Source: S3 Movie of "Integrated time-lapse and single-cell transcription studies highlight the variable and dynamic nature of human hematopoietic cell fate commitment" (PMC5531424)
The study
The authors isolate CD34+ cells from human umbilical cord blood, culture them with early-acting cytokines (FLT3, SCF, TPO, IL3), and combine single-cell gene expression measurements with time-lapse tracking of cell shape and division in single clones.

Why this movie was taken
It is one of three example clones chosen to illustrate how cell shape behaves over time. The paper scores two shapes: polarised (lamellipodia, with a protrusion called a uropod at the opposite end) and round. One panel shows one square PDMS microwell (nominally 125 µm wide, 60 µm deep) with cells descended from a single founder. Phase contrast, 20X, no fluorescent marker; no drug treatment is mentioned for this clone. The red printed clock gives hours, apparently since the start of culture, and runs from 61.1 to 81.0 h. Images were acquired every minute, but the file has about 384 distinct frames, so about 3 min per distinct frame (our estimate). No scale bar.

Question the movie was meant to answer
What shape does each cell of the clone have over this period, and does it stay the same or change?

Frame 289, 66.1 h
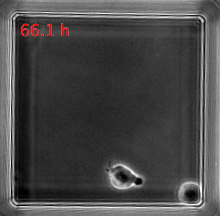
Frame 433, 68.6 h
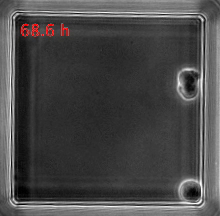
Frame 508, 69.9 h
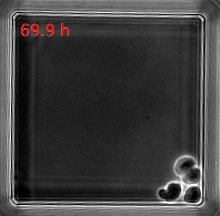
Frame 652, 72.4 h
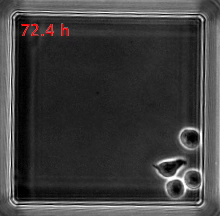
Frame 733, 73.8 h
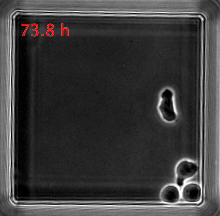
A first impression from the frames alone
Round cells drift toward the same corner, polarised cells leave it: a possible ratchet between passive transport and traction. The frames show smooth spheres with no visible front repeatedly moving in one broad direction. One cell goes from the open well toward the shared corner between 64.0 and 64.5 h (roughly 35 µm by the nominal well width, mostly while round). The mobile mother slides down the wall before division, and later spheres come down the same wall at about 1 µm/min. Most excursions away from that corner are by cells with a knob behind. The notes argued against a shared current because one neighbour moved a few micrometres the other way around 79.0 h, but that was a small shift beside touching cells. The long free displacements agree with each other. Inference: a tilted floor, slow flow or repeated stage acceleration moves weakly attached round cells, so the clone's clustering would be partly mechanical, and round versus polarised would also mean weakly held versus gripping. Active migration by unseen protrusions is the alternative.

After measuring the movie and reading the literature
Round blood cells slide into one corner
In this one clone, blood progenitor cells that rounded up away from their neighbours moved toward the same lower-right corner of the well in 15 of 15 time windows, at up to about 1 micrometre per minute, while crawling-shaped cells more often moved away; a slight tilt or slow flow is the likely but untested cause.

The cause could not be tested: there are no beads, fixed cells or rotated dish in these files. What follows is one clone counted in detail, with one other movie for and one against.

Blood progenitors in this clone alternate between a crawling form, with a front and a rear knob, and a smooth sphere. I tracked the spheres found in a montage of the whole movie. While free of neighbours they moved toward the lower-right corner in 15 of 15 windows of about 12 min; crawling cells did so in 20 of 50, and their larger moves were mostly away, 15 against 3. Walls could fake this, since a cell high on the right wall has few ways to go. From that same place, spheres went down in 9 of 9 windows and crawling cells went up in 12 of 15. The longer slides reach 45 um at 0.7-1.0 um/min. The image itself is steady. Spheres in the cluster are different: 3 of 10 windows pointed away, all small.

In S2, a round clone, the lone founder crosses the empty floor as a sphere, 130 um at 0.92 um/min, into the same corner, where its progeny stay. Fig 2A shows a founder in that corner by 9 h, and Fig 4A a round clone packed there beside a spread polarised clone. A shared direction across wells suggests a dish-wide push. From the scatter of nine S2 steps the push would be about 4 fN, a tilt below one degree. That is inference; slow flow or stage jolts are not excluded, and active movement keeps about 17%.

Two results limit the claim that round means weakly held. The S2 founder was round and stayed within about 6 um for some 33 h before it slid. In S1, 2 of 2 tracked round cells stayed put. Either the push was absent there and then, or round cells can be held. Rounding may permit release; it does not guarantee it.

The paper's text, Methods, Figs 2-4 and S5 Fig give shape, switching and cell cycle; the pattern is visible in Figs 2A and 4A but not stated or plotted. The nearest paper opened, PMC2980494, names drift of non-adherent cells as a problem. What is left as new is its dependence on cell shape. Labels and episodes were chosen by eye and windows come from few cells, so p values are only indicative.

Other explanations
1. Active migration by round cells with unseen protrusions (about 17%). For: speed like that of polarised cells (mean 0.76 um/min); a dark dot trails the S2 cell at 38.4 h; S2 step headings vary widely, 15-80 deg on the free floor. Against: same corner in different wells, sliding along walls, staying there for hours.
2. Attraction to neighbours (about 5%). Against: S2 and Fig 2A founders were alone.
3. Stage acceleration or medium flow instead of tilt: each could be the push inside the best explanation. Methods give a Biostation IM and 20 fields but no detail that decides it. No tracer was tracked.
4. A push that started late in S2 (about 37 h), rather than release of the cell: not excluded; one cell only.
5. Boundary bias (cells on a wall can only go one way): tested; at matched right-wall starts polarised cells went up in 12 of 15 windows, round down in 9 of 9.
6. Image drift: excluded.
7. Chance or selection by eye (about 5%).

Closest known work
PMC2980494 (opened) is the nearest: it says long-term imaging of non-adherent cells is complicated by 'drift and cell migration' and uses microwells to confine them. Same nuisance. New here: inside microwells the drift depends on cell shape, has one direction, and is interrupted when cells polarise.
PMC5531424 (opened, source): same cells; polarised = moving. Says nothing on where round cells go.
Abstract only: PMC10165398, partial adhesion loss triggers rounding; other cells, no transport. PMC13617278, HSPCs on fibronectin adhere and most are round, which speaks against round = loose. PMC3619129, T-cell uropods carry adhesion receptors.
Other searches found nothing closer; they cover only openly licensed titles and abstracts.

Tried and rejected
Area segmentation: merged touching cells; only 2 round windows, and 11 of its 61 'polarised' windows overlapped hand-labelled round episodes, so they were removed. Automatic ring score also passed polarised bodies. Variance-peak tracking of S1 with several cells and template tracking of the small S1 founder failed, so that founder is not counted. Template tracking of the S2 founder near the top wall failed and was replaced by wall-registered variance centroids. Arc test of three directions, P = 0.03, used an arc chosen from the same data; not relied on. Episode sign test p about 0.001 is indicative only.

